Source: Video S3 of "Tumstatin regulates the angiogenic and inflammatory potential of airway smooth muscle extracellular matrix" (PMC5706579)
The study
The authors grow human airway smooth muscle cells from people with or without asthma, treat them with tumstatin (a fragment of collagen IV) or vehicle, remove the cells, and test how other cells behave on the extracellular matrix left behind.

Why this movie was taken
It is one of four example movies (non-asthmatic or asthmatic matrix, vehicle or tumstatin). Here the matrix comes from non-asthmatic cells treated with recombinant human tumstatin (50 µg/ml). Primary human neutrophils were seeded on this decellularized matrix in a channel slide (IBIDI µ-slide) with a gradient of the chemoattractant IL-8 (100 pg/ml). Single panel, greyscale transmitted light; no fluorescent marker is described. Images were taken every 30 s for 1 h (121 frames). No clock or scale bar is visible in the frames supplied, and the side of the IL-8 source is not stated. Individual cells were tracked with a MATLAB algorithm.

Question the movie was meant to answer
How do neutrophils move on this matrix in an IL-8 gradient, in terms of path length, speed, straightness and direction?

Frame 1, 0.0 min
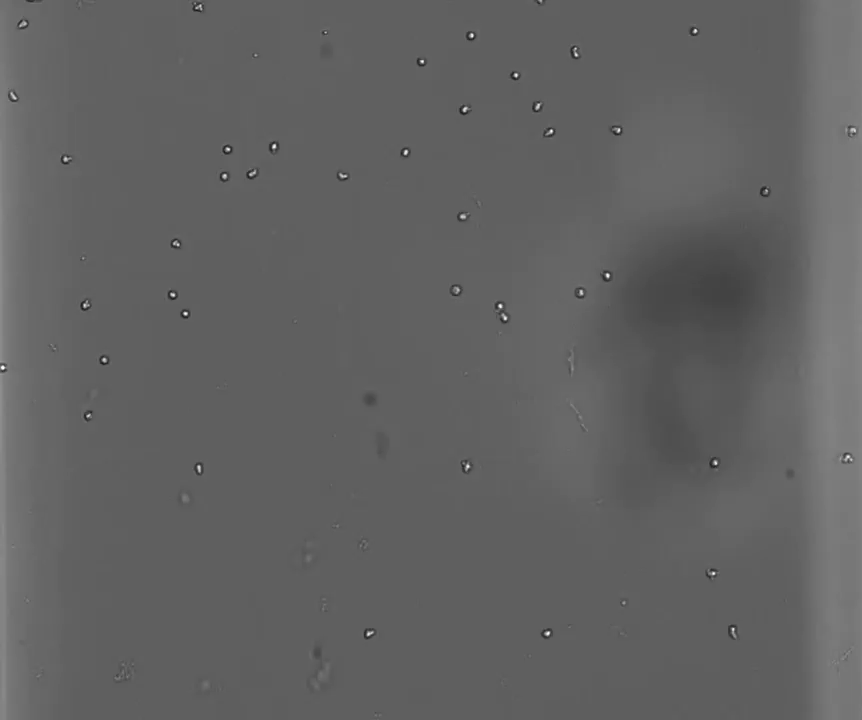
Human neutrophils have been placed on matrix that non-asthmatic airway smooth muscle cells laid down under tumstatin, with the muscle cells then removed. Neutrophils normally sense IL-8 through the G-protein-coupled receptors CXCR1 and CXCR2. Stronger signalling on one side favours Rac- and Arp2/3-driven actin protrusion there, while RhoA and myosin II contract the rear. Integrins and other adhesion receptors give grip, so the matrix can alter speed and persistence even when the gradient is unchanged. The IL-8 dose is low, about 12 pM and well below the nanomolar affinity of these receptors, so directional bias may be weak and the matrix's influence easier to see. The movie probes whether the cells crawl, how straight, and whether they share a direction.

At the start, some forty neutrophils lie scattered, mostly singly, so most should move without colliding. Many are compact and round, as expected of unpolarised or weakly attached cells, but several are already elongated or irregular, with small protrusions, suggesting that polarisation has begun. Their long axes show no obvious common orientation. The faint thin threads between cells are probably matrix strands or residue of the removed cells. One frame cannot show movement, and the IL-8 source side is unknown.

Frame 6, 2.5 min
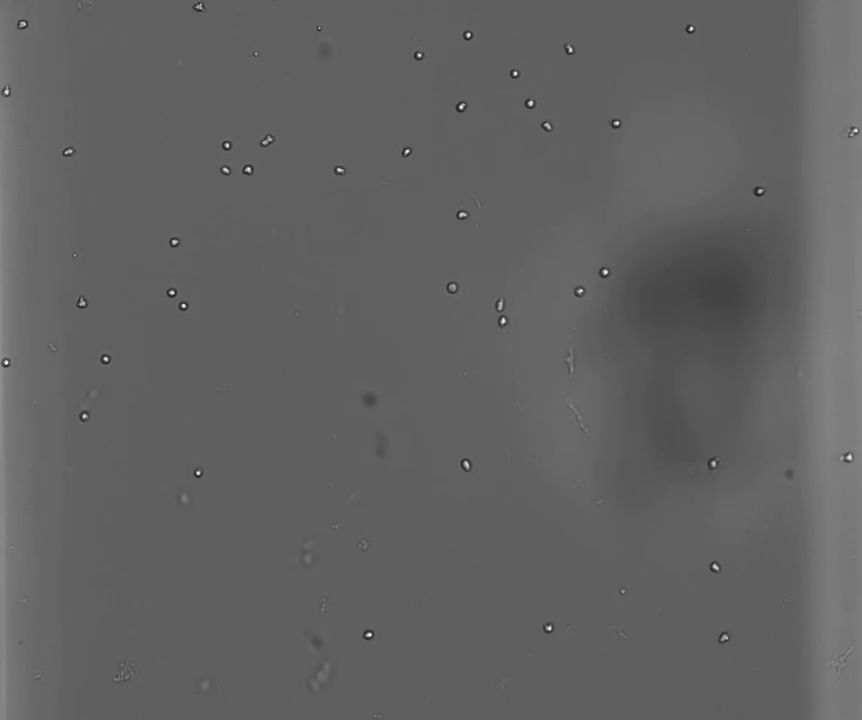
The neutrophils are polarising and testing the matrix, but most are not yet travelling persistently. Over 2.5 minutes most move less than one cell diameter, and the fastest about one. Several reshape between round and elongated or lobed. One cell bulges to one side, then rounds up almost where it started, as expected if an actin-driven protrusion fails to win enough adhesion or a stable rear. In the touching pair, one cell elongates and the two separate slightly, so contact has not locked them together.

Many displacements share a small component toward the same end of the field, roughly parallel to the channel edges, though a few cells move against it. Some tiny specks shift the same way while the matrix threads stay put, so weak fluid flow may be carrying loosely attached cells. This shared shift is therefore not yet evidence of chemotaxis to IL-8. The shape changes and opposing movements do point to active motility.

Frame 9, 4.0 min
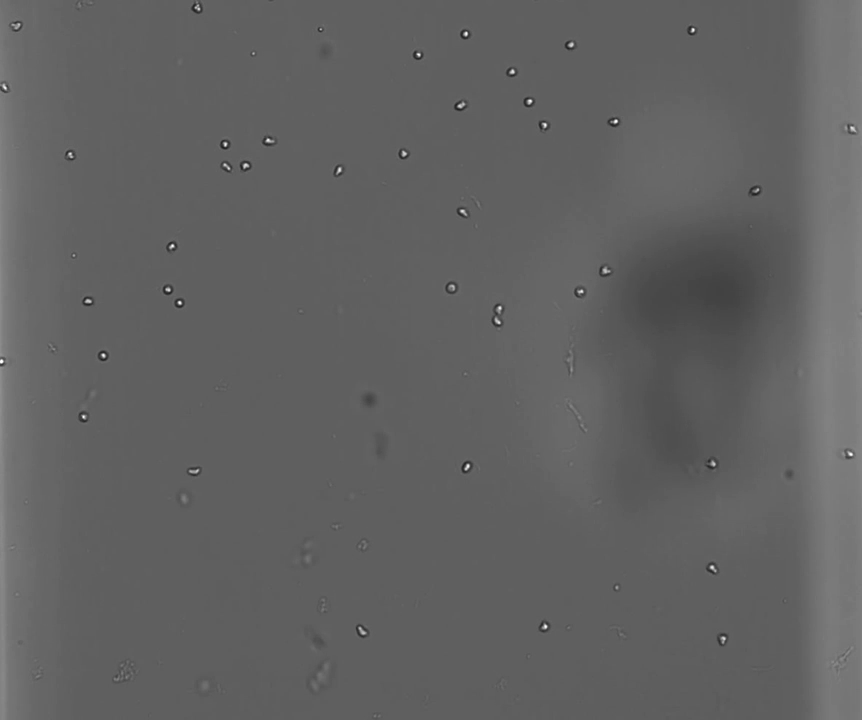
Polarisation is becoming effective crawling in some neutrophils, but it is still brief. One forks into two protrusions, elongates along one, then moves about half a cell diameter that way and rounds up. This fits competing actin fronts resolving to one, followed by myosin-driven rear retraction. A nearby cell lengthens along its path and advances in the opposite sense to most neighbours, so it is not simply being carried. In the touching pair, the elongated cell shortens and they close up again, so the earlier separation did not last.

Two neighbouring round cells shift in parallel with their spacing kept, and a third round cell follows similarly, while another stays put. A tiny speck moves in much the same direction, so passive drift of weakly attached cells remains likely. The common shift is now diagonal, about a tenth of a diameter both along the channel and toward one channel edge, and round cells share both components as much as elongated ones. With displacements this small, neither steady flow nor IL-8 guidance is established.

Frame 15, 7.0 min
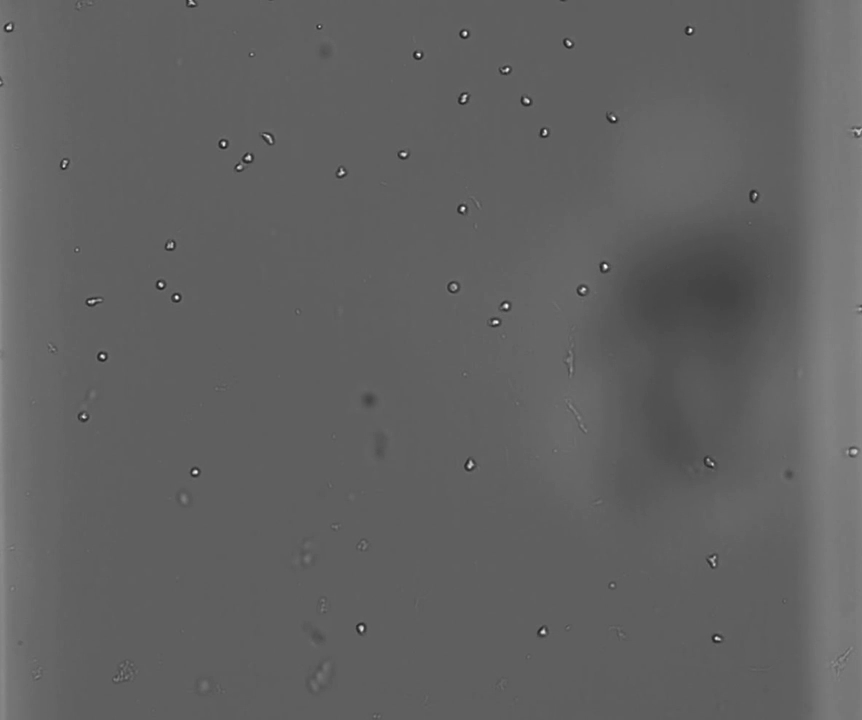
The neutrophils are now repolarising repeatedly, spending more effort on changing shape than on travelling, and most finish within about half a cell diameter of where they began. The clearest advance is brief: in the cluster of four, one cell crawls about a diameter in a minute, then slows as it meets a neighbour, which shifts ahead of it. Whether the contact itself slows it is a guess. The earlier touching pair separates in opposite directions and this time stays apart. Another elongated cell rounds up, then lengthens along a new axis, probably as one actin front collapses, myosin II retracts the rear and a new front forms.

Crosswise shifts are now evenly split between the two channel edges, so no chemotactic direction to IL-8 is visible. Along the channel, more than twice as many cells still move toward the end favoured earlier. Round cells carry that shift while elongated ones do not, and loose specks drift the same way, so weak flow probably still nudges poorly attached cells. Several others stay put. Short, frequently reset runs would give low straightness.

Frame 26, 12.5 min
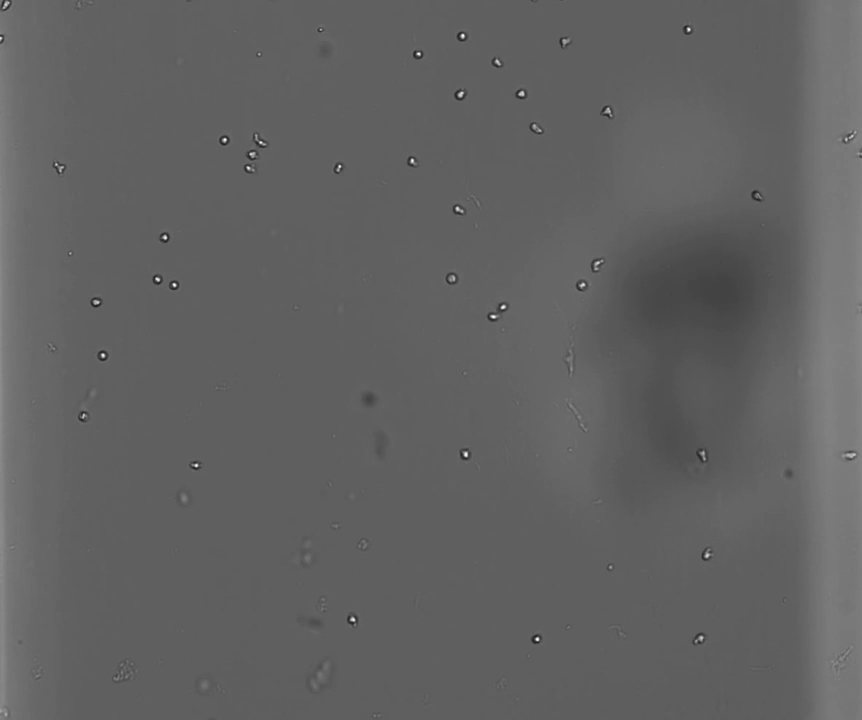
The neutrophils keep remodelling their shape faster than they travel, but a weak shared bias builds beneath those resets. Most motile cells end half to one diameter away, and many are displaced diagonally: about two dozen move toward one channel edge against five the other way, and about nineteen toward one end against eight. Several stay fixed like the matrix threads.

The clearest traveller crosses toward that edge by over one diameter in about three minutes, then slows, as if its front lost persistence. Another neutrophil lengthens, shortens and bends with little net travel, probably through competing actin protrusions and rear contraction. In the cluster of four, three cells draw into a close chain, which could be chance or local signalling.

The along-channel part is mostly passive: rounded cells shift about a third of a diameter that way, polarised cells hardly at all, and most loose specks still drift toward the same end. The crosswise part appears in both cell types. In this kind of slide the attractant varies across a 1 mm bridge between two reservoirs, and a tracer gradient is still shallow an hour after filling (PMC3118187), so only the crosswise component could reflect chemotaxis and the cue may still be building.

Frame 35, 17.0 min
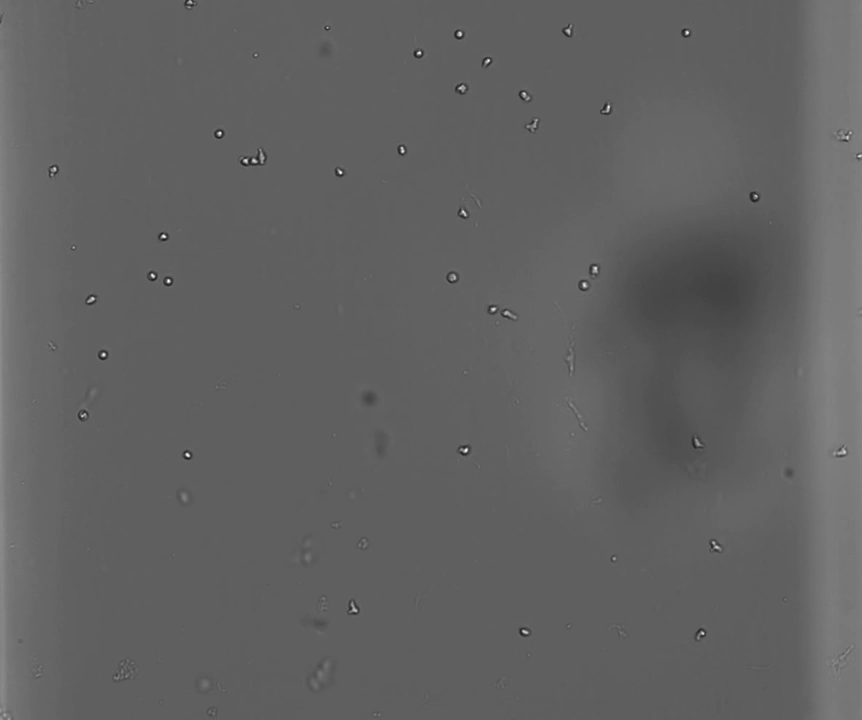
The neutrophils are now combining frequent shape resets with modest net crawling, and the bias toward one channel edge and one end persists. Roughly a dozen cells gain ground toward that edge against only a few going the other way, yet the largest net shifts are only about one to one and a half diameters in 4.5 minutes. Several round cells stay fixed, probably unpolarised or firmly attached. Other rounded cells shift toward the favoured edge at least as far, on average, as the polarised ones, so the crosswise bias is not confined to crawling cells. Specks share the movement along the channel but none clearly drifts toward that edge, so bulk flow does not neatly explain it either. Weak guidance by IL-8 is possible, but with its source unknown it is not shown.

The close pair slides past one another, then one cell elongates and crawls away, so contact neither traps nor stops it. The three chained neutrophils instead clump and rearrange into a touching row, suggesting adhesion or local signalling. Elsewhere one neutrophil retracts its protrusion and rounds up in place, probably because its front lost actin assembly or grip.

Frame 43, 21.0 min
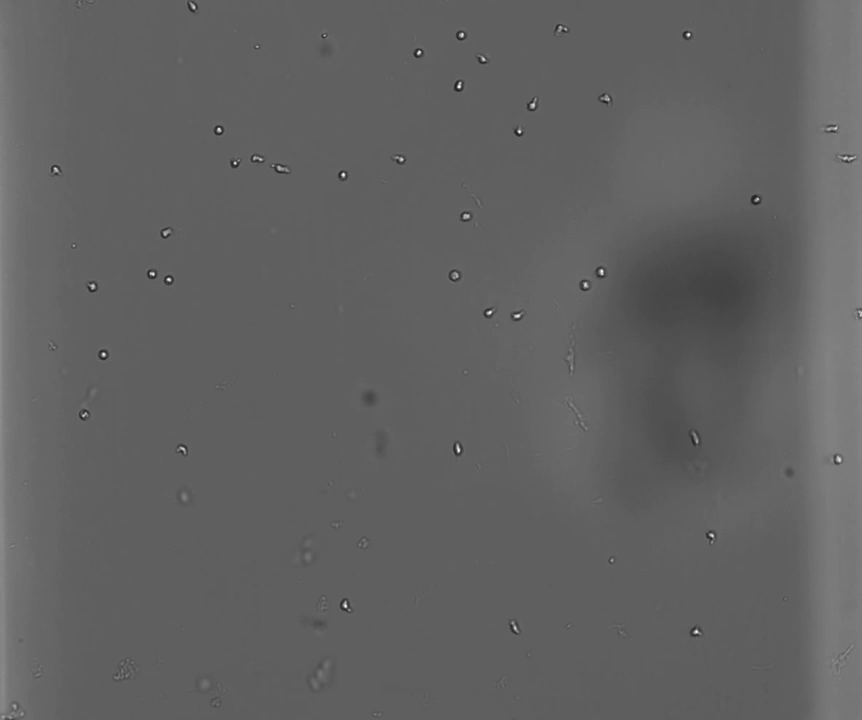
The neutrophils are breaking contacts and changing polarity, while most still gain little ground. The touching row of three comes apart: all stretch along the row, one end cell detaches by 19 minutes, and the other crawls off the opposite way by about two diameters, the middle cell staying nearly put. Their contact was therefore reversible, weakening my suggestion of adhesion or local signalling holding them together. Elsewhere one neutrophil retracts a bent protrusion, then extends into a rod at roughly a right angle with little net shift, probably as a new actin front replaces the old.

A crosswise bias remains: about fifteen cells shift toward one channel edge and around half as many the other way, while movement along the channel is mixed. Most round cells barely move, and specks disagree in direction, so the bias belongs mainly to polarised, crawling cells rather than flow. That is compatible with weak IL-8 guidance, with local matrix cues and random turning still possible.

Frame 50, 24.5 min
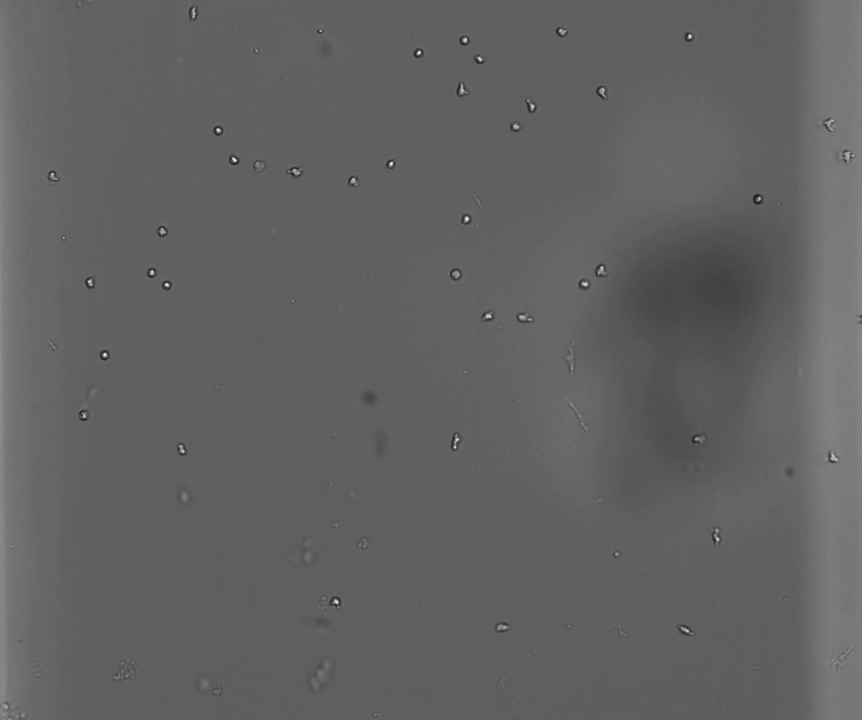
The neutrophils are still protruding actively, but few turn this into travel, and their shared crosswise bias fades. Among cells with clear crosswise shifts, roughly equal numbers go toward each channel edge, and the farthest moves only about one and a half diameters. The bias I noted at 17 and 21 minutes is therefore not sustained, which weakens the case for steady IL-8 guidance, although 3.5 minutes is a short sample.

Roundness is not a fixed state. One round neutrophil stretches across the channel by 22 minutes, lies roughly at right angles a minute later, then becomes compact and stalls about a diameter away. Another, beside a neighbour that stays round, repeatedly extends and retracts with almost no net shift. Two rod-like cells near one edge become multi-pronged and stay put, probably because several actin fronts compete without one dominating. One former row member becomes rounder and fainter, perhaps flattening onto the matrix, while its neighbour continues crawling away.

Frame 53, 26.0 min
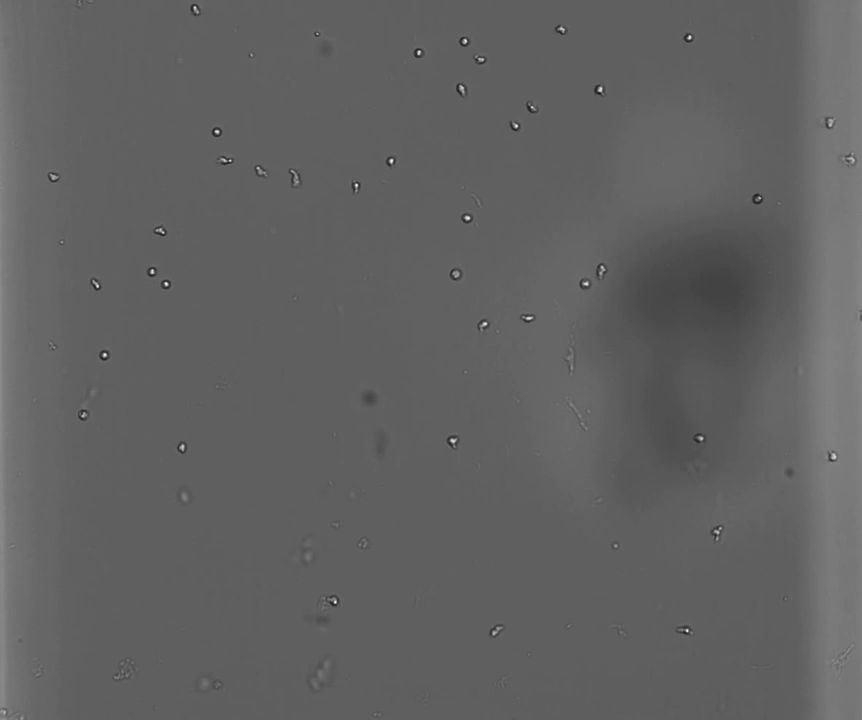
The neutrophils still turn most of their activity into reshaping. Over these 90 seconds the fastest moves only about one cell diameter, and the clear crosswise shifts remain split between the two channel edges, so no renewed IL-8 bias appears. The former row member that had become round and faint is a rod by 25 minutes and then slants. Its flat look was therefore a brief pause, not lasting spreading. On one side of it, a compact neighbour stretches across the channel and shifts away by most of a diameter. On the other, a cell lying across the channel switches to lie along it within the last 30 seconds, a speed that suggests rapid actin assembly at a new front while the old one retracts.

One of the two multi-pronged cells near the edge draws in its arms and becomes compact, perhaps through myosin II contraction, while the other stays branched. Several round cells hold their shape and place, so shape switching is frequent but not universal.

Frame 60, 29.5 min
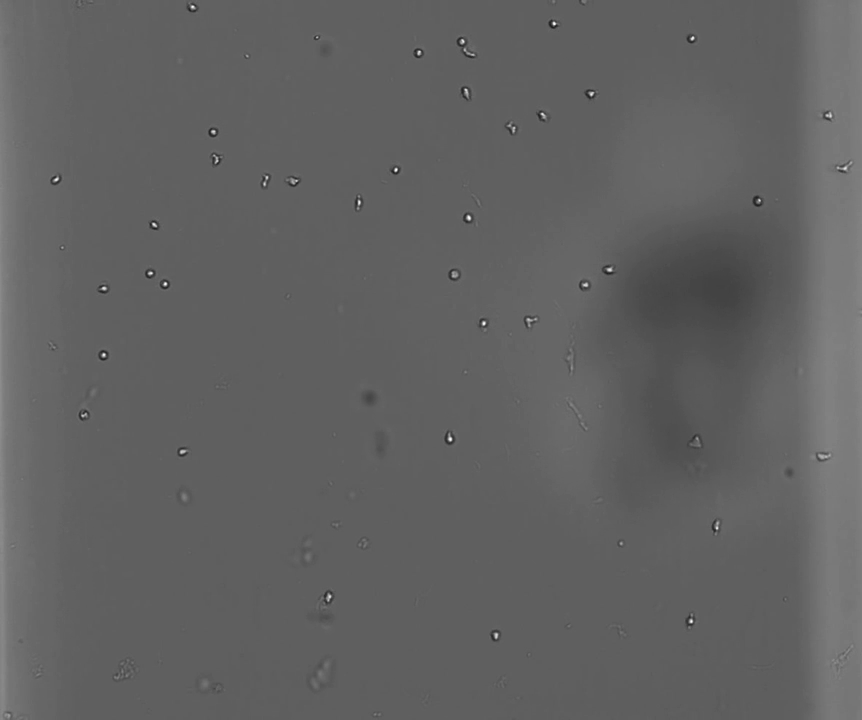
Repeated repolarisation without lasting travel still dominates. In 3.5 minutes most neutrophils gain less than one diameter. The farthest moves about one and a half, mainly along the channel. Clear shifts remain split both across and along the channel, so no shared IL-8 response re-emerges.

The former row member that had abruptly turned along the channel becomes compact, then lies across it again by 28 minutes, with little net shift. Its new axis lasted under two minutes, suggesting that a front can form quickly without being stabilised.

Contact again has mixed outcomes. One elongated neutrophil touches its round neighbour at 26.5 minutes, rounds up and shifts away by most of a diameter while the neighbour stays put. Elsewhere another crawls up to a round cell and ends curved close beside it, possibly touching. A previously compact neutrophil becomes triangular and fainter by 29–29.5 minutes, probably by spreading on the matrix; whether this lasts is unclear. Most round cells stay put, so motility remains uneven.

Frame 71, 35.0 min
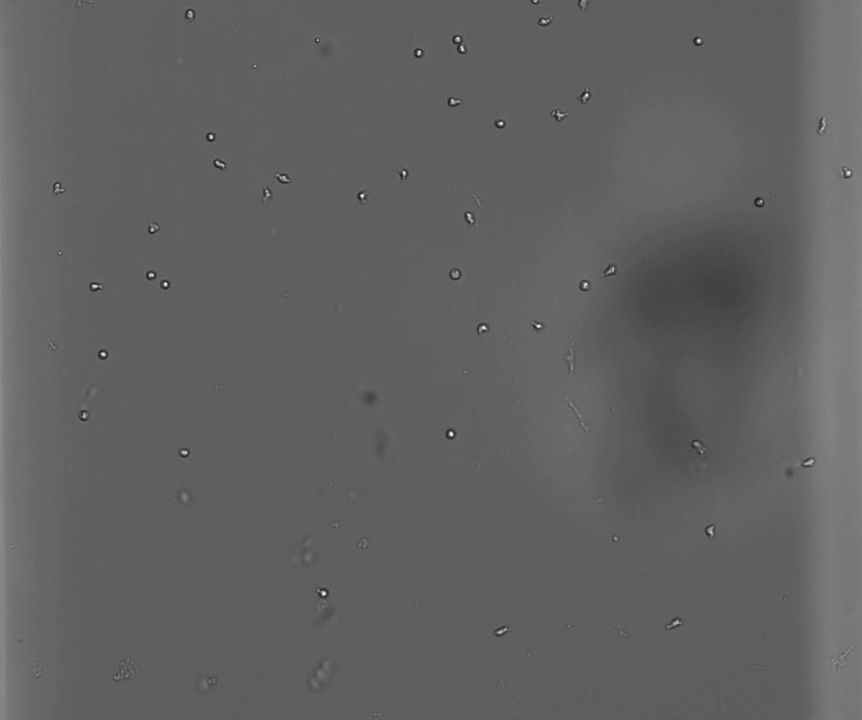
The neutrophils still reset their polarity more than they travel, but a modest shared bias returns. Over 5.5 minutes roughly twice as many cells shift clearly toward one channel edge as the other, though the largest shifts are only about one and a half diameters, one of them against the trend. A similar majority moves along the channel, but now toward the end opposite the one favoured in the first quarter-hour. Such a reversal runs across any crosswise IL-8 gradient, so guidance is not established. Specks disagree in direction and several round cells stay fixed, arguing against uniform flow.

The triangular neutrophil noted at 29.5 minutes soon compacts and then elongates, so its spreading was brief. Another flattens and fades at 32–33 minutes, then rounds up brightly by 34, probably as contraction overcomes adhesion. Beside a stationary round cell, a neighbour bends, becomes three-lobed, compacts and stretches again with almost no net shift, as if competing actin fronts never settle. By contrast, the curved cell near another round neutrophil shortens and stays close against it.

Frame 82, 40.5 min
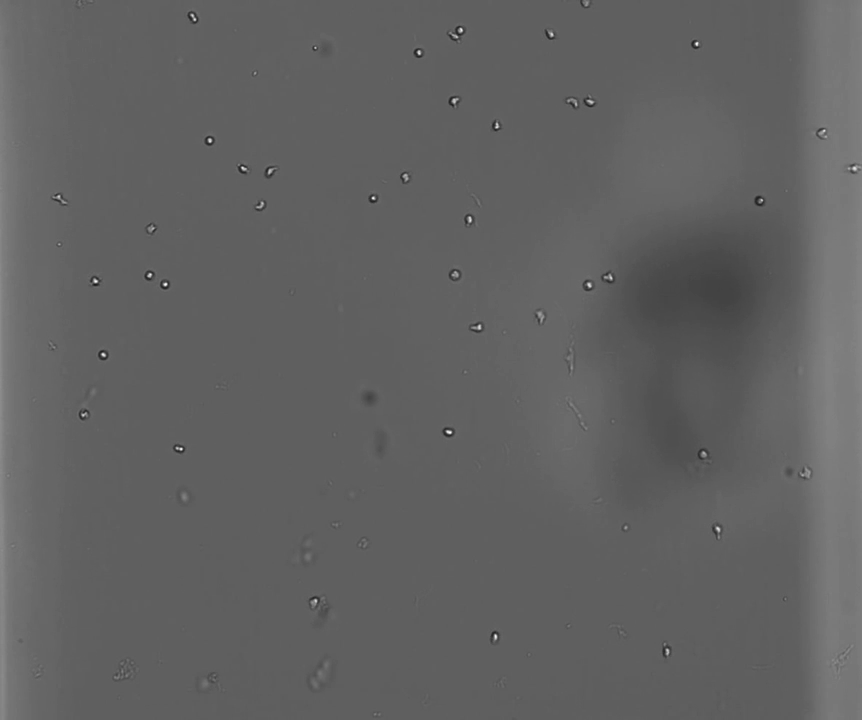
A few neutrophils now hold one polarity long enough to crawl, while most still reset in place. The two farthest travellers gain ground in nearly every minute, ending about two and two and a half diameters away, probably with one stable actin front and a contracting rear. Even so, if a cell is about 10 µm wide, this is only 4–5 µm per minute, slow for neutrophils on many other surfaces.

One traveller crosses the channel while a neighbour comes the other way, more than halving their gap. Elsewhere, a multi-pronged cell becomes a rod aimed at a neighbour by 37 minutes, then compacts beside it by 38. Chance encounter or local signals such as leukotriene B4 could explain either.

Crosswise shifts are again about evenly split, so the modest bias at 35 minutes fades and IL-8 guidance remains unsupported. About twice as many cells move toward one channel end as the other. A previously stationary round neutrophil protrudes at 36–37 minutes, then rounds up in place, so some quiet cells can still polarise.

